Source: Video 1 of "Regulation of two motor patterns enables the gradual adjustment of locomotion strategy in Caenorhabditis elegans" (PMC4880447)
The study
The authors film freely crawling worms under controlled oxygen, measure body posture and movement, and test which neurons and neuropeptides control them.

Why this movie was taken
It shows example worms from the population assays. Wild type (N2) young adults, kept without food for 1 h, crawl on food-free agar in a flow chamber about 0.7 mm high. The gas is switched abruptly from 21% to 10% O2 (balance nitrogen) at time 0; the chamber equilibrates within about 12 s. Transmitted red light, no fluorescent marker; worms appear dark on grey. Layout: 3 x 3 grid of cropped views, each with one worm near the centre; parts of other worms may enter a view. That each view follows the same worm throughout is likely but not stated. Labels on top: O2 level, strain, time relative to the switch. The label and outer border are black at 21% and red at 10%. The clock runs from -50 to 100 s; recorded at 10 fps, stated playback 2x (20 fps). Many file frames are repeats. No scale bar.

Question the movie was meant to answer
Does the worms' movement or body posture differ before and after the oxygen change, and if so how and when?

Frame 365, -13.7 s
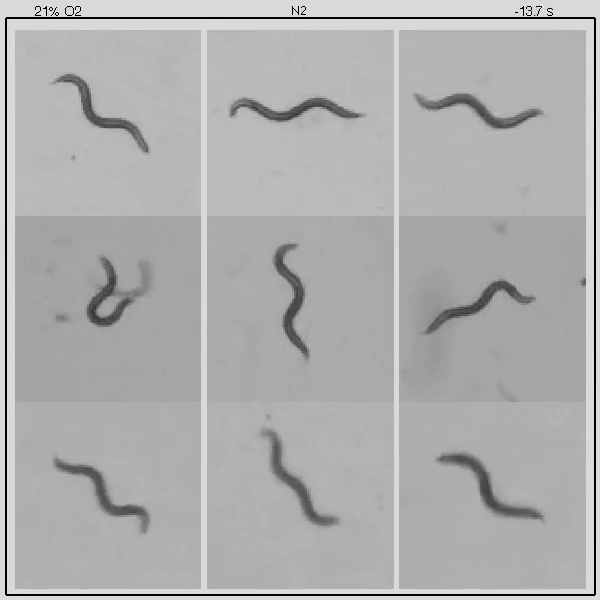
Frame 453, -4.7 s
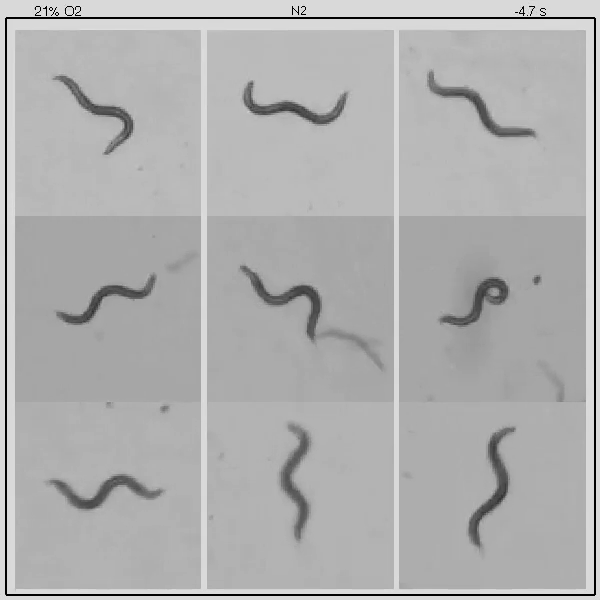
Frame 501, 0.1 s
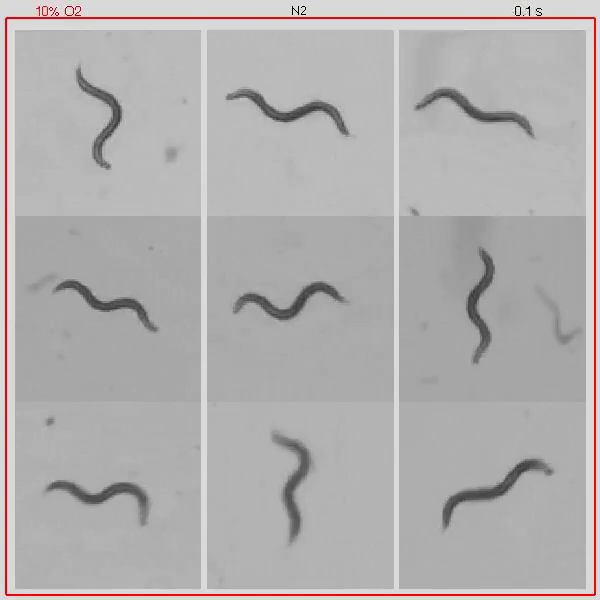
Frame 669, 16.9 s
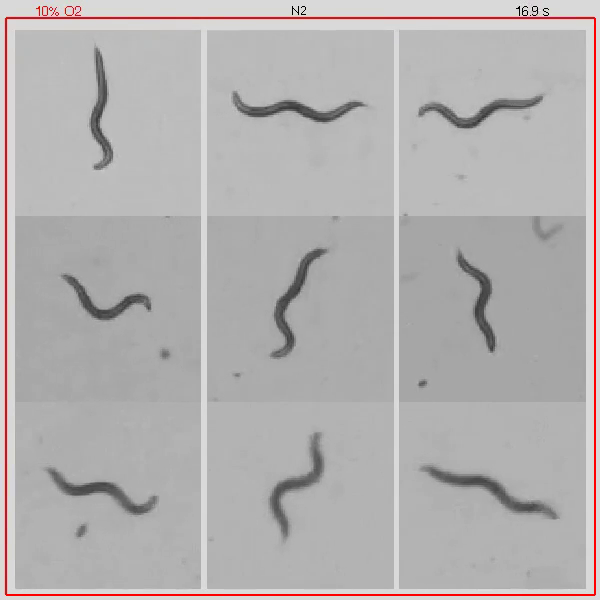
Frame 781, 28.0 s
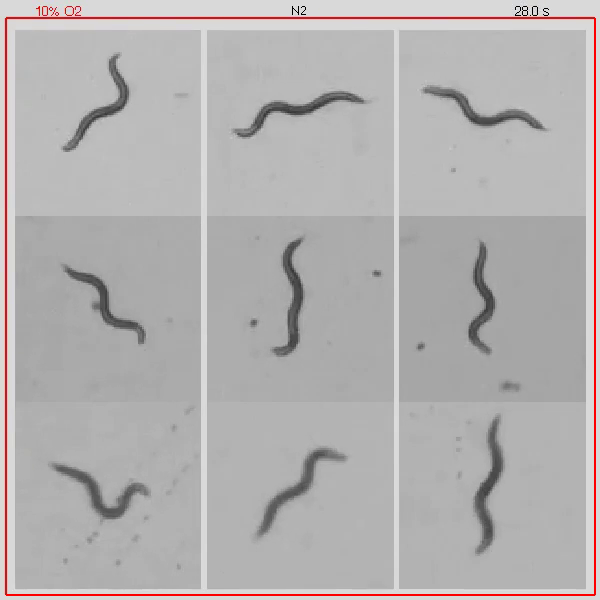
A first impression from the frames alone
Head bending continues over a nearly stalled trunk wave. Frames and earlier note measurements: after the switch, mid-body bending falls to little over a third of its rate while head bending keeps roughly 60-80%. A simple loss of drive along one coupled oscillator should slow both alike. Inference: head motor neurons form a generator separable from the ventral-cord wave, and falling oxygen selectively closes the gate between them. A worm could then sample odour or gas with its head without travelling. The background asks about posture but does not predict this split.

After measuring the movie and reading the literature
Worm heads keep bending while bodies nearly stall
When oxygen suddenly drops, the body wave of crawling worms slows to about 40% of normal while the head keeps bending at about 70%; the same laboratory later reported this oxygen response as "head-casting" during slow crawling.

Two limits first. No movie shows worms at constant 21% oxygen or a switch to the same gas, and no neuron is imaged. What makes the split, and whether oxygen is needed, therefore cannot be settled here.

A crawling worm starts each bend at its head and passes it backwards. Before the switch this was nearly one to one: 133 head half-bends against 132 near the tail. Between 3 and 20 s after the drop to 10% oxygen, the nine worms made 91 half-bends at the head and 48 near the tail. Bending speed fell to 0.71 of baseline in the head and 0.39 in the trunk, with the head higher in 9 of 9 worms (p=0.004). Following individual bends, 34 of 99 stopped before mid-body, against 33 of 412 before; the fraction rose in 7 of 9 worms, while worms 0 and 2 had none. Frozen worms score 0.1-0.2 and raw frames show the motion, so it is not noise. Video 2, one worm, agrees.

The first reader inferred that falling oxygen closes a gate between head and body. I find no sign that the moment of switching is special: at equal trunk speed, head rate is the same just after the switch and later (5 of 9 worms higher later, p=0.43). Both periods are at 10% oxygen, and slow forward bouts at 21% number only three windows in two worms, with a somewhat higher head rate than after the switch. A general link to slow crawling is thus the better account, not a proven one. Nor do stopped bends explain worms 0 and 2.

Figure 1G of the source paper plots the effect for one worm without discussing it. Its other oxygen-shift figures that I opened show speed, turning and undulation, pausing and neuron activity, not head against trunk. Kaplan et al. (PMC7014571), from the same line of work, define head-casts as bends ending before mid-body, attribute them to SMD neurons, and report slower propagated bends with more head-casts after this same oxygen drop. That covers the finding. Fouad et al. show separable rhythm generators under perturbation.

What may be left is timing: the head itself slows at first (0.56 at 4.5-6.5 s) and recovers by 12-20 s (0.78; 9 of 9 worms) while the trunk does not change consistently (5 of 9, p=0.82). This is post hoc, uncontrolled, and gas is still changing early on, so I hold it as a weak lead. Overall: a real observation, already published, with an oxygen-specific gate unsupported.

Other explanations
1. Oxygen selectively closes a head-to-body gate (first reader). Would predict relatively more head motion just after the switch than at equal trunk speed later; not seen (5 of 9 against 4 of 9, p=0.43). Not excluded, since the later period is also at 10% O2 and 21% slow bouts are too few. About 0.12.

2. Passive or within-bend effects: head bends damped at the neck, or quick head movements within slow travelling bends. Fits worms 0 and 2. Not testable from posture. About 0.12.

3. One coupled oscillator losing drive. Predicts equal counts along the body; observed 91 head against 48 posterior. About 0.02.

4. Tracking noise or reversals. Frozen worms give 0.1-0.2, and forward-only windows keep the split. About 0.04.

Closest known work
PMC7014571 (Kaplan et al. 2020; opened in passages): nearest. Same: O2 downshift off food gives slower propagated bends and more head-casts, defined as bends ending before mid-body (Fig 8I-K, 14 assays, 30 s before/after); SMD and B-type motor neurons as drivers; link to crawl speed. Differs: uses 30-s blocks; the passages read do not describe an initial slowdown of the head. Left as new: only that early sequence.

PMC5780042 (Fouad et al. 2018; opened in passages): head and tail can oscillate at separate frequencies when neck muscles or motor neurons are inhibited. Differs: imposed perturbation, and the tail is the faster part.

PMC6736843 (RIS stop neuron; abstract only): possible cause of a whole-body stop, untested here.

PMC4854516 (RME and head-bend amplitude; abstract only).

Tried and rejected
Tracking noise (frozen worms 0.1-0.2); bend-count threshold (p=0.02, 0.02, 0.008 at 0.5, 1, 2); reversals (forward-only); repeated frames (none among kept frames). My earlier statement that the ratio is 'equal or lower' just after the switch is withdrawn: the paired test shows no difference (p=0.43). Recovery times, head above 0.65 of baseline at 4.6-14.5 s and trunk at 10-52 s (never in one worm), are reported but not used because head and trunk start from different depths, so one threshold favours the head.

